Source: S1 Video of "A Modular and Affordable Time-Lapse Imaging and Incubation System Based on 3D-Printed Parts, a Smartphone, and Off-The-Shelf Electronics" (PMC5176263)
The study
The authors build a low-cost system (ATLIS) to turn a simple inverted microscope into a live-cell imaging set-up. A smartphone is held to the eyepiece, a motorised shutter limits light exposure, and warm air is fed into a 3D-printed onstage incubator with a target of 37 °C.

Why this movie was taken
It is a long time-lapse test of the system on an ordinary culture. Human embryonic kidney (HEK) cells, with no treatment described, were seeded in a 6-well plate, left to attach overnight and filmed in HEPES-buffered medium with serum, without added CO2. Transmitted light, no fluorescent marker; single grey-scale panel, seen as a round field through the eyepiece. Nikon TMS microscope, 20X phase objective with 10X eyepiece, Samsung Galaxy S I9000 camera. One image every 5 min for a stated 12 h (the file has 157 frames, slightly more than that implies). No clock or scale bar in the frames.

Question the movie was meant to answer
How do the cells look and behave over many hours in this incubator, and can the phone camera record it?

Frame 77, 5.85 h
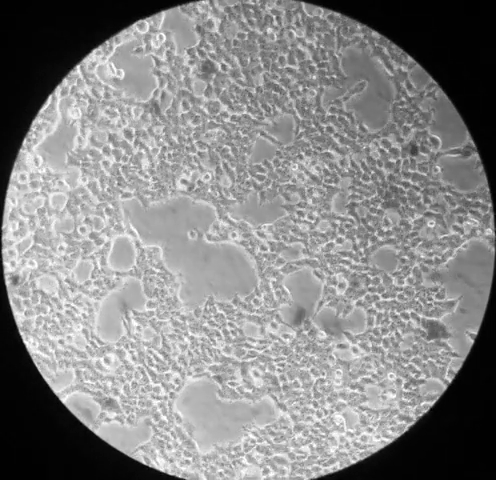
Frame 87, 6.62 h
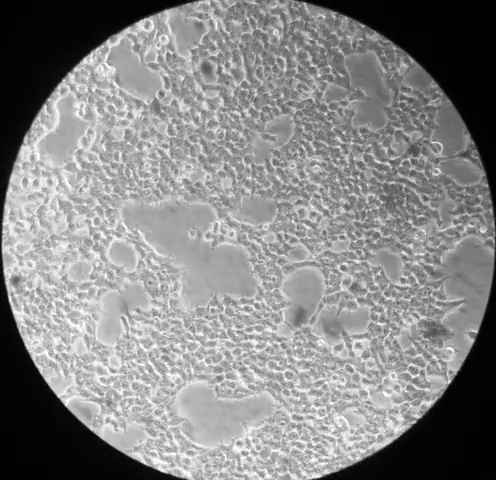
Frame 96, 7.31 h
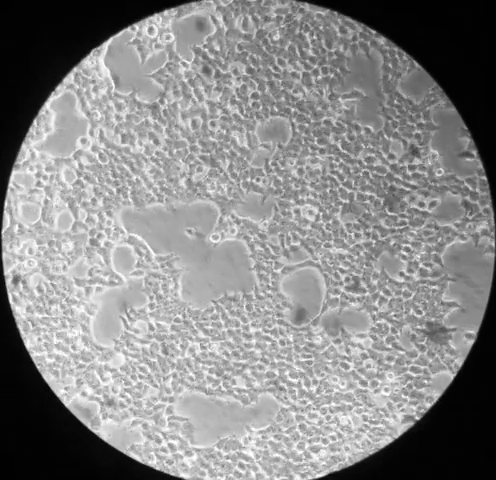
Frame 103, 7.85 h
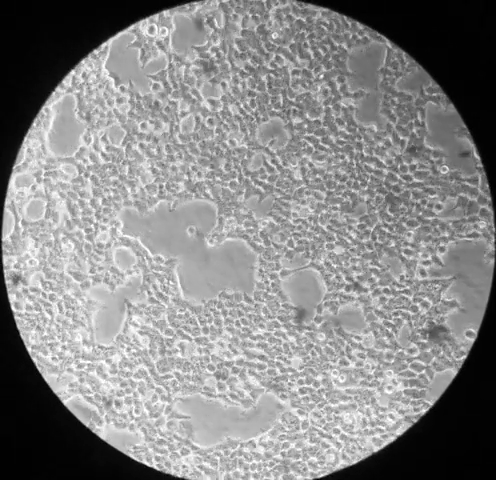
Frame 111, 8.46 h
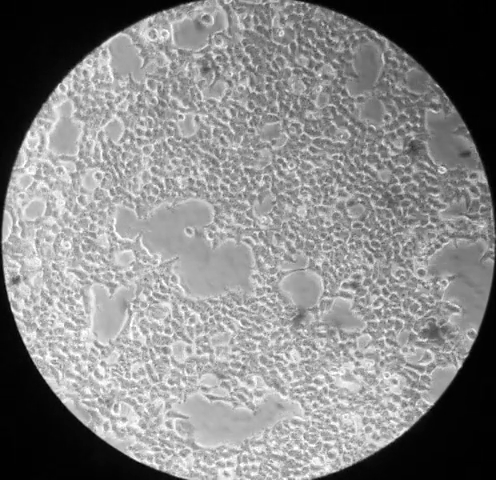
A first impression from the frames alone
Several separated gaps switch from holding or growing to closing at about the same time (roughly 7.3 to 9 h). Seen: the left-central gap and the rounded gap to its lower right stay large or grow until about 7 h. After that the rounded gap nearly vanishes by about 9.5 h, the left-central gap shrinks, and the two upper-left gaps also contract between about 7.3 and 9.1 h. These gaps do not share a border, so a local link failure cannot explain all of them. Inference: a sheet-wide variable may have crossed a threshold, such as crowding pressure from rising cell number, relaxation of tension, or a slow change in medium or temperature. Other gaps reopen in the same period, so the switch is a bias and not a rule.

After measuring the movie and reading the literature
Gaps reopen less often as cell sheet fills
In one film of an untreated human kidney cell culture, 9 of 11 traceable gaps grew back less often after about 8 hours, so the bare area shrank faster, but no shared trigger was shown.

The tests that matter most come first. If separated gaps truly switched to closing together, their closing rates should be synchronous. They are not, in a weak test on 21 gaps (p = 0.19). Without the largest gap the bend in total bare area nearly vanishes, and the four quadrants of the field turn at 8.2, 9.9, 3.0 and 9.3 h. A second field, nuclear counts and a temperature log do not exist here, so the cause cannot be tested.

What is seen is narrower. Total bare area falls fast in the first hour, changes little until frame 94, then falls about three times faster, and this is robust to image sharpness. Of the four named gaps, three peak or hold near frame 96 and then contract; the left-central gap loses only about 12% by frame 128. Other gaps had been shrinking all along.

The clearest change is in reopening. Of 11 gaps present on both sides of frame 94, nine grow less often afterwards, one more often, one the same. Allowing for a split chosen from the data and for gaps being born and dying, shuffles give p = 0.012 for 15 gaps and p = 0.031 for the seven alive throughout. Leaving out the four named gaps, the effect is small and not significant (p = 0.12). Growth also partly returns after frame 125. So a shared timing has modest support; a field-wide rule does not.

The plainest reading is that edges advance and retreat all the time, and that net regrowth fades as the sheet fills. A count of cell-like blobs rises smoothly by about a third. That crowding or division is responsible is inference. A step fits the share of growing gaps better than a straight line, and edge loss also sped up modestly, so a threshold is not excluded.

Time labels need care. Six steps look like single missing images, one right after frame 98. With these added, the bend is near 8 h and the file runs about 13.6 h, in keeping with the paper's panels. The scratch movie shows no upturn at that age, though it is a different geometry.

The paper shows four of these time points but measures no gaps. The nearest paper opened, PMC13404738, reports growth-driven closure of one large gap. What is left as new is a count from one field. Next: several fields with labelled nuclei and logged temperature, with and without a division blocker, asking whether reopening fades at the same coverage.

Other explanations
1. A sheet-wide threshold (crowding pressure, relaxation of tension), about 15%. For: shared timing of reopening loss beats shuffles (p = 0.012, 15 gaps), and a step fits better than a line. Against: closing rates are not synchronous, quadrants disagree, density proxy and flow speed show no step, and reopening partly returns. The shuffle tests shared timing, not abruptness; a gradual trend would also pass.
2. Chance or selection by eye, about 15%. For: without the four named gaps the effect is small and not significant (p = 0.12, 11 gaps); one field; gaps are not independent. Against: 9 of 11 gaps.
3. Temperature, pH or medium change, about 7%. For: no log for this run. Against: other runs hold about 37 C for up to 4 h, and S2 shows no upturn. Not excluded.
4. Missing frames, focus or threshold as the whole story, under 3%. After clock correction the slopes are still -0.0040 and -0.0121 per h; rescaled thresholds agree.

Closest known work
PMC13404738 (nearest; passages opened): millimetre-scale gaps in mouse epicardial sheets close mainly by growth-driven compressive stress. Same: growth filling gaps. Differs: one engineered gap, steady proliferation, no reopening or multi-gap timing in the passages read.
PMC13469578 (passages opened): model in which holes grow, shrink, heal or persist. Same: gaps that go both ways. Differs: simulation of near-confluent sheets, no timing against rising density in the passages read.
PMC4510701 (passages opened): edge speed depends on curvature; purse-string pulling can move an edge forward or backward. Differs: engineered gaps.
Abstracts only: PMC7954790, PMC4309897, PMC3053312.
Left as new: only the count that 9 of 11 spontaneous gaps in one HEK field reopen less often after about 8 h. My searches found no paper with this count; they were few.

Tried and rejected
- Synchrony of closing rates: p = 0.19 for all gaps; 0.09-0.33 when one of five gaps is left out.
- First reopening shuffle (p below 0.001) set aside: it used a split chosen from the data and did not allow for gap birth and death. The corrected version gives p = 0.012.
- Without three of the named gaps (rounded and both upper-left): p = 0.03 with the split searched over, best split frame 71, but 0.07 at frame 94.
- Flow-speed trigger: no step; the spike at frame 98 is probably a missing image.
- Density step: none seen in the proxy.
- Area away from the rim: break at 7.1 h; without the largest gap it moves to 11.4 h as a slowing.
- Clean speed switch: net closing per edge rises from about 0.3 to 1.3 px/h, but from changes in both gain and loss.
- Limits: gaps under 120 px are dropped, merges count as growth, and pixel gain and loss include gaps that merely move.

